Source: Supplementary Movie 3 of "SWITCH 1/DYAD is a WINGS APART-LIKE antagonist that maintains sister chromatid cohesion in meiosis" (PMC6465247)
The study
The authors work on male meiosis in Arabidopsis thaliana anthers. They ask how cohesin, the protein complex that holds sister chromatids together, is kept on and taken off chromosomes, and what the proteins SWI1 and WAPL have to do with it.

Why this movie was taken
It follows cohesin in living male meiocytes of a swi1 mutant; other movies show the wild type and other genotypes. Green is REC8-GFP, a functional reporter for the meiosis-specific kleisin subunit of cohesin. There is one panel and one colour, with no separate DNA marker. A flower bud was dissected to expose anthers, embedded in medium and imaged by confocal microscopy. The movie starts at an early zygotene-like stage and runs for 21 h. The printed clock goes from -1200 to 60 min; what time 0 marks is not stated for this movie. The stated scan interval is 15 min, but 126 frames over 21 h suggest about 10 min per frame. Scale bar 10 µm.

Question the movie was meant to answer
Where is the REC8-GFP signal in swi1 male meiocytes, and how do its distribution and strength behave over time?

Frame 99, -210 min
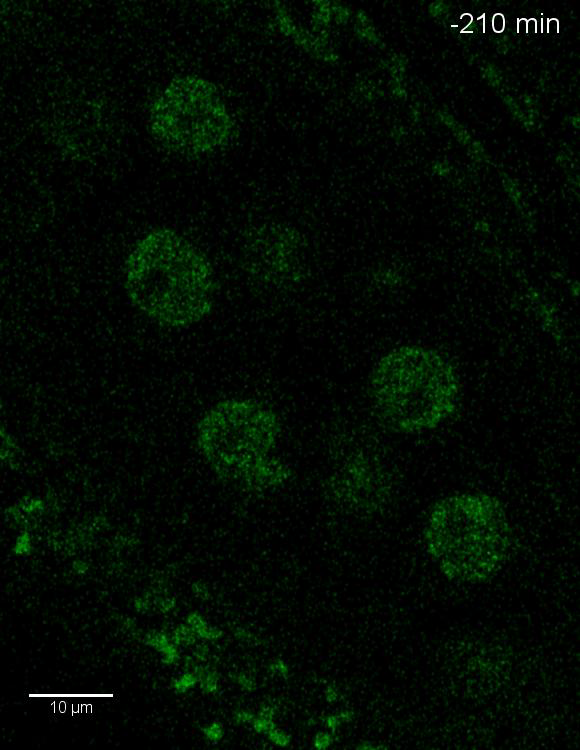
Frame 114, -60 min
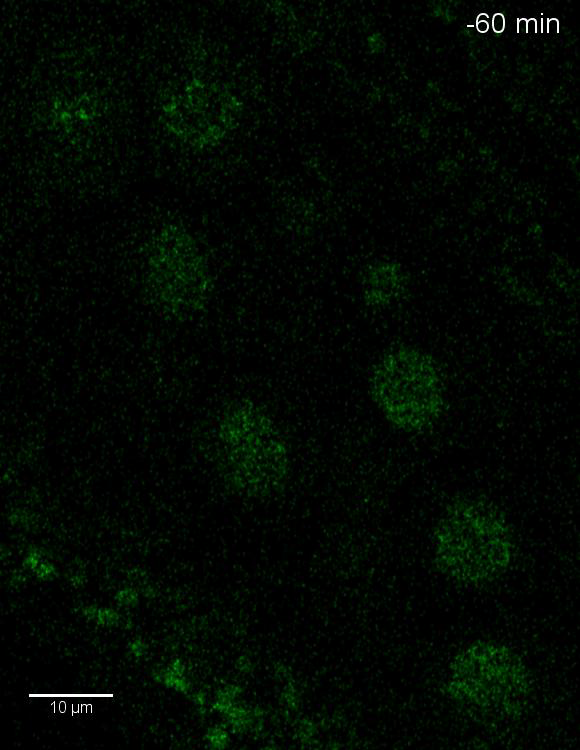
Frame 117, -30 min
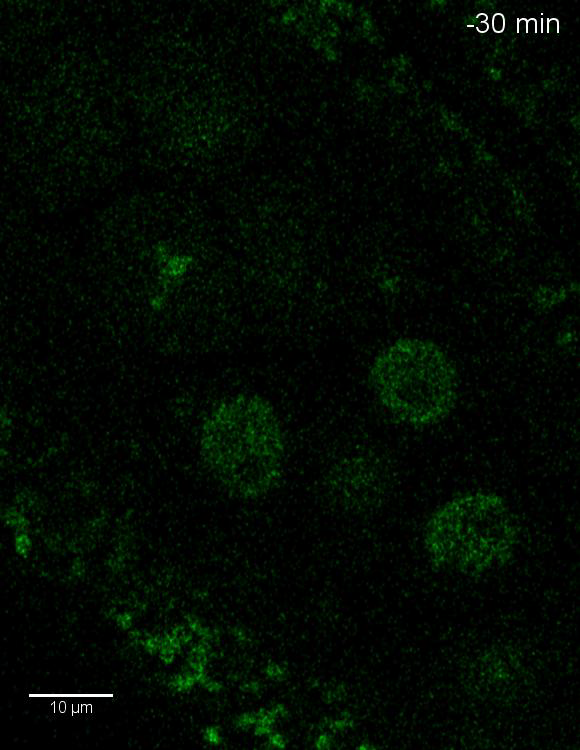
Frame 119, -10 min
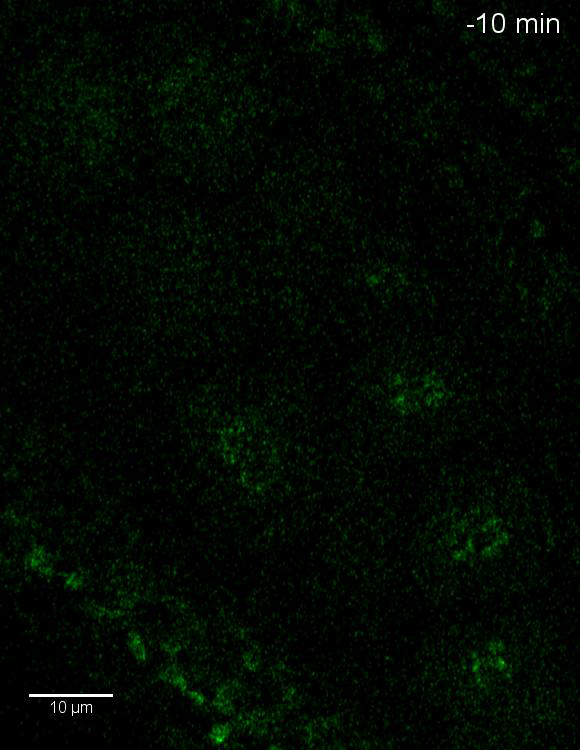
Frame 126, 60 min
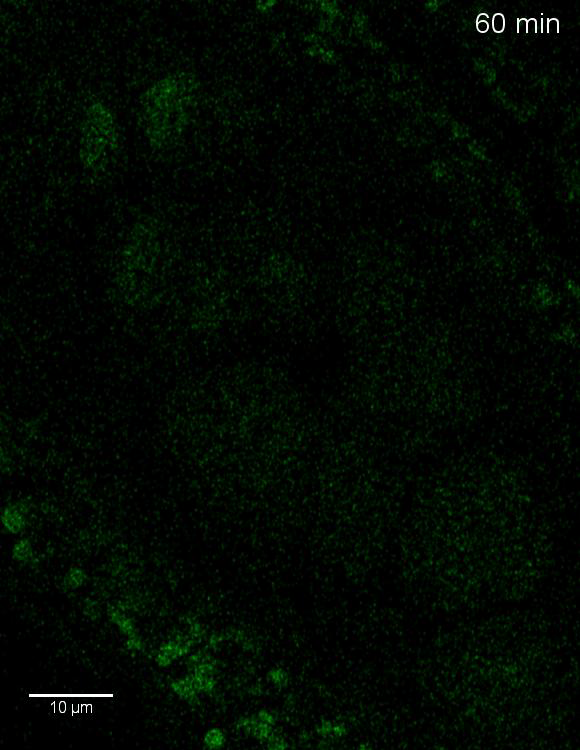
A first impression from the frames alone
Prophase exit unmasks a minor REC8 pool that stays in streaks and clumps without SWI1. Seen: for about 19 h REC8-GFP fills the nuclei without long threads. When the nuclear edge disappears and signal spreads through the cell, bright streaks, spots or a clump stay behind in every well-sectioned cell. Inference: nuclear envelope breakdown acts as a natural washout, diluting soluble REC8 so that a chromosome-bound fraction shows. That fraction may have been hidden by the soluble pool all along, or may load or become stable late. Established: SWI1 is thought to protect cohesin from WAPL, so a residue in swi1 implies WAPL-resistant sites (perhaps centromeres or heterochromatin), incomplete removal, or nonspecific trapping.

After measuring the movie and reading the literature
A little cohesin stays on chromosomes without SWI1
In one movie of Arabidopsis male meiotic cells lacking SWI1, a small part of the cohesin marker REC8-GFP stays in spots or bars, probably on the condensed chromosomes, for roughly 10 to 50 minutes after the nucleus opens; the paper's own figure already shows such spots and its peer review discusses them.

Two tests the interpretation needs are missing or went against it. The movie has no DNA or centromere marker, so chromosome binding is inferred. And my check that nuclear REC8 is diluted into the cell failed: the cytosol did not rise in 4 of 5 cells, though neighbouring cells contaminate the measurement and ring medians rose in 4 of 5.

What is seen: without SWI1, REC8-GFP fills the nucleus for most of the movie. In frames 114-122 the bright nuclear disc gives way to a cell-wide haze, and specks, a clump or a bar remain. By eye this holds for 7 of 7 followed cells. By measurement it is clear in 5 of 7, at 6 to 11 robust SD at best frame, against at most 4.3 in 12 null windows from four of those cells; the two upper-left cells are not clear, one scoring 3.9 in a frame where specks are visible. In 2 of 7 cells the residue becomes a straight central bar, read as an edge-on metaphase plate. It fades within roughly 10 to 50 min; focus jumps blur this.

The most likely reading is a small REC8 pool on chromosomes (about 80%). The triple mutant swi1 wapl1 wapl2, with REC8 on threads, forms similar, stronger bars. Condensed REC8 near clock 0 is seen by eye in 5 of 5 other movies, so the event is not special to swi1; the wild-type numbers are weaker support, since earlier frames score almost as high.

Untested: the cause of unmasking, whether the pool was hidden or late, and whether its sites resist WAPL. Prophase texture rises only slightly (Fano 6.2 to 6.8). Synthetic insertion shows that a 16% bound share on 20 long threads would be found in only 8% of nuclei, so this decides nothing. The authors' prophase immunostaining, fuzzy but chromatin-associated, favours a hidden pool.

The finding is not new. Fig. 5a shows the specks at swi1 metaphase I, and a reviewer drew the same inference; the authors answered with prophase data only. The nearest other paper, PMC6559805, describes diffuse REC8, then dots on condensed chromosomes, then near-complete loss in wild type. What is left is the time course and the bar shape in one swi1 movie. PMC11148194 states that all cohesive cohesin is gone in swi1 prophase, so whether this residue holds anything together remains unknown.

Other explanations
The first two are sub-readings of the residue and overlap the main explanation.
1. WAPL-resistant sites, e.g. centromeres or heterochromatin: about 25%. For: few discrete specks in Fig. 5a. Against: bars span the plate; no marker. Incomplete WAPL removal or exchanging REC8 fits as well. Untested.
2. Late loading or stabilisation: about 15%. For: slight texture rise; wild-type brightening at clock 0. Against: condensation predicts both; prophase immunostaining shows chromatin signal.
3. Nonspecific trapping in the spindle region or aggregates: about 15%. For: lower-right frames 121-122 look fibrous; no soluble-GFP control; no DNA marker. Against: compact bars and the triple-mutant resemblance.
4. Noise, focus or display artefact: under 5%. Null at 4.3 or below in 12 windows, and the paper's still shows it. Two of 7 cells are not clearly above null.

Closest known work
PMC6465247 (source, opened): nearest. Same residue as a still image, same inference raised by its reviewer. Left as new: only the time course at exit and the bar arrangement, from one movie.
PMC6559805 (opened, passages): wild-type REC8-GFP goes faint and diffuse, then small dots as fully condensed chromosomes, then almost disappears at anaphase I onset, with remaining centromeric REC8. Same reporter and sequence; differs in genotype.
PMC11148194 (Arabidopsis SORORIN, opened, passages): states all cohesive cohesin is lost in swi1 prophase, and suggests SORORIN acts at the metaphase I to anaphase I transition. It speaks against the residue being cohesive; no swi1 REC8 residue measured in the passages read.
Mercier 2001/2003: known only from the review exchange, not opened.

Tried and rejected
Dilution test by cytosol rise: no rise in 4 of 5 cells, annuli contaminated; reported as against/failed. Prophase texture as a test for a hidden pool: too insensitive for thread-spread signal; the inserted signal carried no added noise, so sensitivity is if anything overstated. Texture comparison with other movies: different display scaling and crude masks, not used as a calibrated control. Bound fraction from areas: needs a guessed plate thickness, no number given. Paired bodies at upper left in frames 122-126 may be REC8-GFP back in re-forming nuclei (inference), not counted as residue.

